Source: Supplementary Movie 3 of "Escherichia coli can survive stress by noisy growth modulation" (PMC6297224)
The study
The authors follow single Escherichia coli cells by time-lapse microscopy to study RpoS, an alternative sigma factor that controls much of the general stress response, and how its expression relates to cell growth.

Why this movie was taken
Most of the paper's movies use another microfluidic device, the Mother Machine; this one repeats the observation in a CellASIC ONIX plate to check whether the device matters. Wild-type cells (BW25113) carry a plasmid with the RpoS-responsive bolA promoter driving GFP (PbolA-GFP), used as a proxy for RpoS. They were loaded in exponential phase and supplied with M9 medium at 37 °C; no stress is described. Single panel: phase contrast in grey, GFP in green, display ranges chosen by the authors; 100x objective. The large dark round objects are not named in the paper. One frame every 10 min; printed clock 0.0 to 11.2 h. No scale given.

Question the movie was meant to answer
How do the reporter signal and growth of individual cells behave over time and across generations in this device?

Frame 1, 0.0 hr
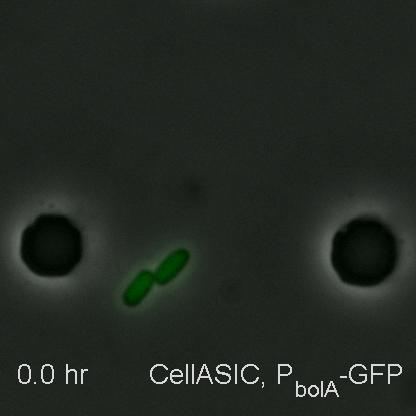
Two E. coli cells, lying end to end and touching at their poles, are the founders of this experiment. They are probably sisters from a recent division, since both are short rods of similar length with a narrow junction between them.

Each cell carries a plasmid on which the bolA promoter drives GFP. RpoS competes with the housekeeping sigma factor RpoD for core RNA polymerase, and holoenzyme carrying RpoS transcribes bolA. From other work, RpoS stays low in fast-growing cells, largely because RssB delivers it to the ClpXP protease; starvation or stress slows that degradation and raises its synthesis. GFP is usually stable, so its concentration reflects production set against dilution by growth: a slowing cell could brighten without extra promoter activity, and brightness lags behind RpoS itself.

Both cells already contain GFP, filling the cytoplasm at a similar level, as expected if they inherited it from one mother. The promoter has therefore been active before or during loading, though the display scale says nothing about absolute RpoS. One frame cannot show growth rate. With fresh M9 and no imposed stress, the test is whether descendants keep this shared level or diverge, and whether divergence tracks growth. The large round objects are probably chamber supports.

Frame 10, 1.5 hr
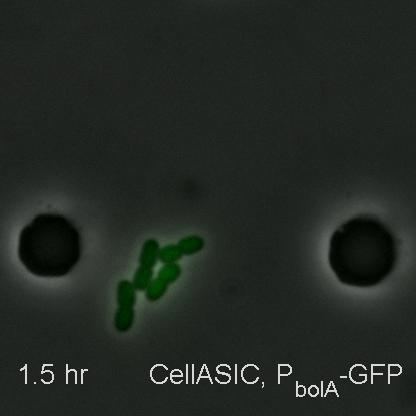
The two founders are growing and dividing, and their descendants' reporter levels are starting to diverge. Both founders constricted by 0.5 hr and had become four cells by 0.7 hr. By 1.5 hr all four have constricted again, giving four pairs of daughters, some perhaps still joined. That is roughly an hour from one constriction to the next, and the near-synchrony supports the founders being sisters.

GFP has dimmed in most cells, by about a third in one founder's descendants, while one pair from the other founder has kept its mother's level. Probably growth is diluting the inherited GFP faster than the bolA promoter replaces it in the dimming cells, consistent with low RpoS in fed, growing cells; photobleaching could add to the general dimming but would not easily explain the difference between cells. The brighter pair has grown without dimming, so its promoter output has about matched dilution. It may have kept more RpoS activity, or simply carry more plasmid copies. It looks slightly shorter than the dimmer pairs but constricts at about the same time, so any growth difference is still small.

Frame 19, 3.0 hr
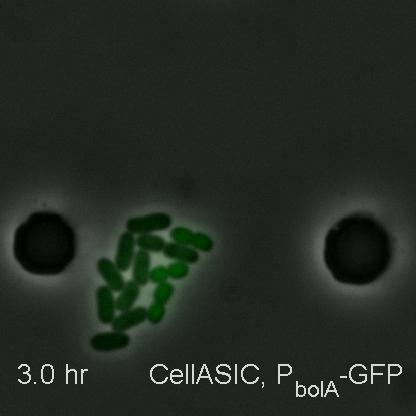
Growth and reporter expression are now separating together, and the early division synchrony has broken. Three of the dimmer cells constricted by about 2.3 hr, followed by two more by 2.7 hr. The two bright sisters and one other cell constrict only around 2.8 to 3.0 hr, giving about sixteen compartments. The bright sisters' cycle is therefore roughly 80 to 90 minutes, against about 50 for the fastest dim cells, which already have elongated daughters. The bright cells are also shorter, as slow-growing E. coli usually are.

GFP keeps falling in most fast lineages, while the slow bright sisters hold theirs almost level and begin to rise, by about a tenth, only near 3.0 hr. Because they grew and were about to divide, a steady concentration already means the bolA promoter made GFP about as fast as growth diluted it, so dilution slowed without continued output is not enough. RpoS activity is probably higher there, though plasmid copy number could contribute. The third slow cell also held its level while its sister, at least as bright at 1.5 hr, went on dimming, so daughters can diverge after division in shared medium. The order of cause remains open: RpoS may slow growth, or slow growth may raise RpoS.

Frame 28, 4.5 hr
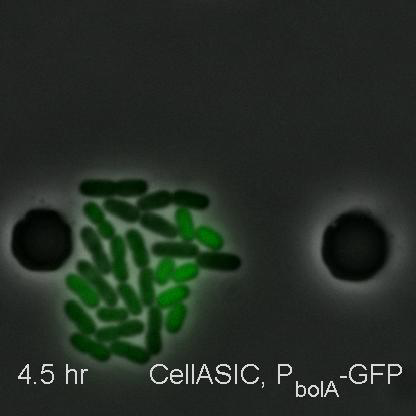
The two states are now being inherited, and the growth gap has widened. All ten dim cells have divided at least once since 3.0 hr. The dimmest, at the colony edge, separated by 4.0 hr, and its daughters have constricted again, a cycle of about 50 minutes. The six bright cells finished separating but have not constricted again in 90 minutes. They have only lengthened modestly while brightening further, so bolA promoter output still exceeds dilution. Both daughters in each bright pair stay bright, as expected if they share GFP and probably also the regulatory state behind it.

The high state can also arise anew. On the opposite side of the colony, a dim cell divided around 3.5 hr and one daughter brightened from about 4.0 hr, while its sister stayed dimmer. Both elongated to similar lengths, so slower dilution cannot easily explain the difference; here promoter activity probably rose before any obvious slowing. Bright cells touching fast, dim ones argue against local starvation.

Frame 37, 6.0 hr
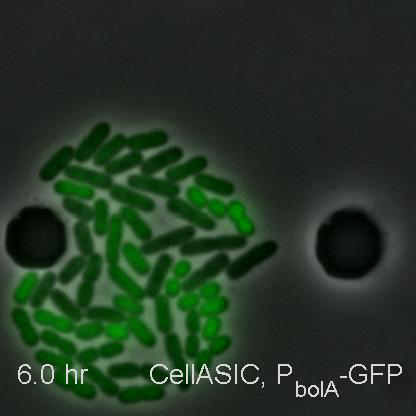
The high-reporter state has persisted through another slow division, while new high cells keep arising. The six bright cells constricted one after another from about 5.0 hr, the last by about 5.7 hr, giving about twelve compartments. Their cycle is therefore now roughly two to two and three-quarter hours. Their daughters are all very short and remain brighter than most neighbours, one pair only moderately so; division alone does not reset the state. Dim cells at the colony edge still divide in roughly 50 minutes.

In the colony interior, two short sisters separated around 5.0 hr at similar brightness. One brightened clearly from about 5.5 hr while both stayed short, suggesting stochastic promoter activation after division. Just inside the colony edge, another sister brightened from about 5.3 hr yet is constricting again, some 90 minutes after its mother did, so brightening need not halt growth at once even if it slows the cycle. One moderately bright cell kept elongating and divided only near 6.0 hr, showing that a late division can reflect delayed septation rather than slow growth. Haze between crowded cells makes small rises in dim cells unreliable.

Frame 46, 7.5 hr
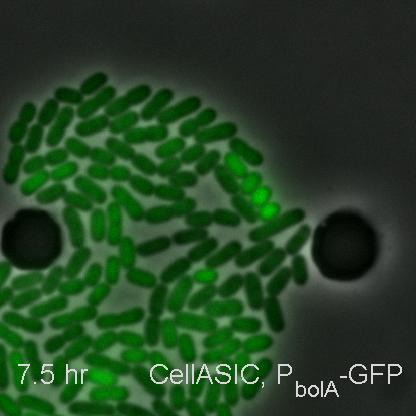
The high-reporter state is now proving reversible: many of the short, bright descendants in the colony's lower right have resumed growth and are losing GFP. Several began lengthening between about 6.3 and 6.7 hr, and by 7.0 hr they were longer and clearly dimmer. Because they lengthened as they dimmed, dilution of stable GFP probably explains much of the fall, with bolA promoter output no longer keeping up. Falling RpoS activity is the likely cause, but reporter lag hides whether it preceded regrowth.

Exit is also individual. Of two bright interior sisters, one elongated and dimmed while the other stayed bright and short beside it. The four bright cells at the upper right edge have not visibly divided again in 90 minutes, and the outer two have brightened further. The state therefore passes through divisions but is not permanent. Meanwhile the dimmest edge lineage divided around 6.3 hr and again near 7.3 hr, so fast growth continues without bolA induction.

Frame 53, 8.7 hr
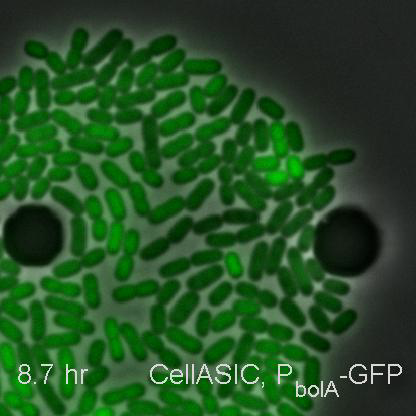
The persistent high-reporter cells are resuming growth at different rates, and one of the two fainter ones leads. Of the four bright cells along the colony's advancing edge, that cell lengthened first and is constricting by about 8.5 hr, some three hours after its last division. The other three have lengthened from about 8.0 hr but show no clear septum. The outer two remain by far the brightest cells here and have held a steady level for the past hour, so bolA promoter output, probably reflecting RpoS, is still roughly matching their slow dilution. That order would fit graded coupling between reporter and growth rather than a strict on/off arrest, although the other fainter cell, equally bright, has not yet constricted.

The lone bright interior cell lengthened only slightly and did not divide, while dim cells beside it constricted around 8.3 to 8.5 hr. The long dim cell next to the bright group divided by about 8.0 hr, and its outer daughter has constricted again by 8.7 hr. Many ordinary cells look slightly brighter, but haze from the denser colony may contribute, so I would not call that induction.

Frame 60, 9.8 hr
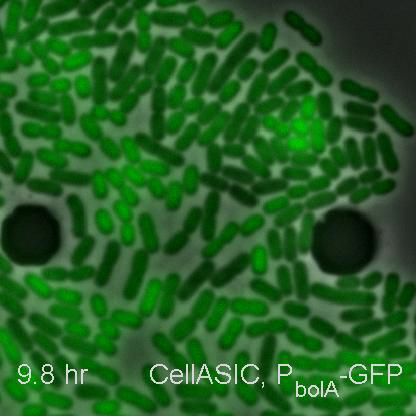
The persistent high-reporter cells are leaving that state one by one, if at all, and not in the order their brightness suggested. Of the four bright cells along the edge, the one that constricted first had become two daughters by about 9.2 hr, but both are still short and bright at 9.8 hr, one of them now among the brightest cells. Its equally faint neighbour constricted at about 9.3 hr after little lengthening, roughly four hours after its last division, and left two very short, nearly round daughters at an unchanged reporter level. Only one cell, previously one of the two brightest, has lengthened and clearly dimmed, still without a septum; the other stays short and bright. This weakens my earlier ranking: reporter level at one moment predicts exit poorly, perhaps because stable GFP records past bolA promoter activity, and division itself does not end the state.

The lone interior bright cell has lengthened by about a fifth but still has not divided, over an hour on, while dim neighbours elongate and divide. Near the left-hand support, a cluster of short cells is moderately bright, possibly a fresh, weaker rise in RpoS activity, though crowding haze adds uncertainty. Near the colony edge, one dim cell is very long without a clear septum, so low reporter does not guarantee prompt division.

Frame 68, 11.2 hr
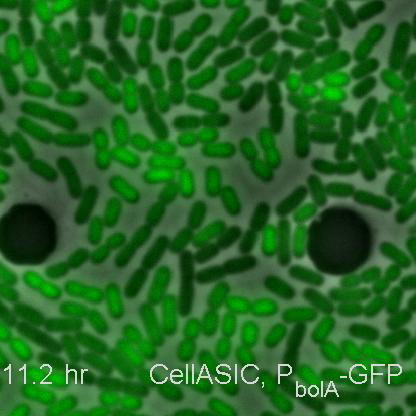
The strongest high-reporter cells remain slow after another 80 minutes, while a milder rise is becoming clear elsewhere. In the original bright group, two sisters born around 9.2 hr have now parted: one lengthens and loses about a third of its GFP, as expected if growth dilutes GFP faster than the bolA promoter replaces it, while the other stays short and remains one of the two brightest cells. Exit is therefore decided separately in each daughter. The other brightest cell has not divided for about five hours, and the very short pair beside them brightens again while barely growing. The lone interior cell also remains bright, short and undivided, more than five hours after its birth.

Between the supports, the cluster I suspected at 9.8 hr brightened in several cells by about 10.5 hr while the haze between cells did not rise, and two stand out by 11.2 hr. Cells elsewhere brightened too, including a short pair nearer the colony's edge and scattered cells beyond the left-hand support, so this induction is not confined to one spot. Some members still lengthened or divided, so it probably slows growth less, if at all.

The colony now fills the field, yet dim and bright cells remain intermixed, arguing against general starvation, though crowding could favour the late rise. Overall, this open chamber shows bolA activity arising, passing through divisions and fading, with slow growth accompanying high signal; causal order remains unresolved.

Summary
RpoS competes with RpoD for RNA polymerase and drives bolA, so GFP concentration reflects recent promoter output balanced against dilution by growth. From 0 to 1.5 h, two probable sister cells divided nearly synchronously, about an hour apart, and most descendants diluted their inherited GFP. By 3.0 h one lineage had kept its GFP level and slowed to 80 to 90 minutes per cycle, as had one sister from another pair; they then brightened strongly and took two hours or more per cycle by 6.0 h. The bright cells kept growing slowly, so promoter output must have matched and then exceeded dilution. Other dim cells entered the high state from about 4.0 h, sometimes without their sister. From about 6.3 h many bright cells elongated and dimmed, while a few stayed short and bright for hours, two of them undivided for five hours or more. By 11.2 h a milder rise had appeared between the supports and in scattered cells elsewhere, amid dim cells that continued to grow. Probably RpoS activity fluctuates cell by cell, persists through divisions and later falls.

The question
The movie answers this partly. Without imposed stress, individual cells in this open chamber move into and out of a high-reporter state that usually accompanies slow growth. The 3.0 and 6.0 h frames show short, bright cells dividing slowly beside longer, dim ones, and daughters of bright cells staying bright. From 6.3 to 7.5 h many resume elongation as they dim. The 8.7 and 11.2 h frames show slow, bright cells persisting and milder brightening elsewhere. Bright and dim cells also mix in the paper's agarose-pad colony, so this heterogeneity is not peculiar to the chamber. The link is loose: some brightening cells kept growing or divided, and one of the brightest cells resumed growth before an initially fainter neighbour. Causal order, pulse duration and correlation strength need tracked lineages, and stable GFP, plasmid copy number and crowding haze limit inference about RpoS.

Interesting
1. Bright cells become short and almost round, and still divide (3.0, 6.0 and 9.8 h). Slow growth alone could shrink them, but chromosomal BolA, whose overproduction makes E. coli spherical in other work [PMC6747721], might contribute. The shape is clear; the cause is a guess. Compare ΔbolA and wild-type cells at matched growth rates.

2. Sisters sometimes diverge after division, both on entering the state (about 4.0 and 5.5 h) and on leaving it (about 7.0 h, and again from 10.2 h). Unequal partitioning of a regulator such as RssB, which delivers RpoS for degradation [PMC10948607], or of plasmids, could bias one sister. I am fairly sure of the divergence, unsure of the source. Use a chromosomal reporter with a second, constitutive colour, and tag RssB.

3. Late, moderately bright cells group between the supports, with others elsewhere (9.8 to 11.2 h). Those in the group could share ancestry or a local environment, perhaps altered flow or mechanical crowding. I am fairly sure of the rise, because the haze between cells stayed level, but less sure of its extent. Trace the lineages, then vary flow and crowding, with a constitutive promoter as control.

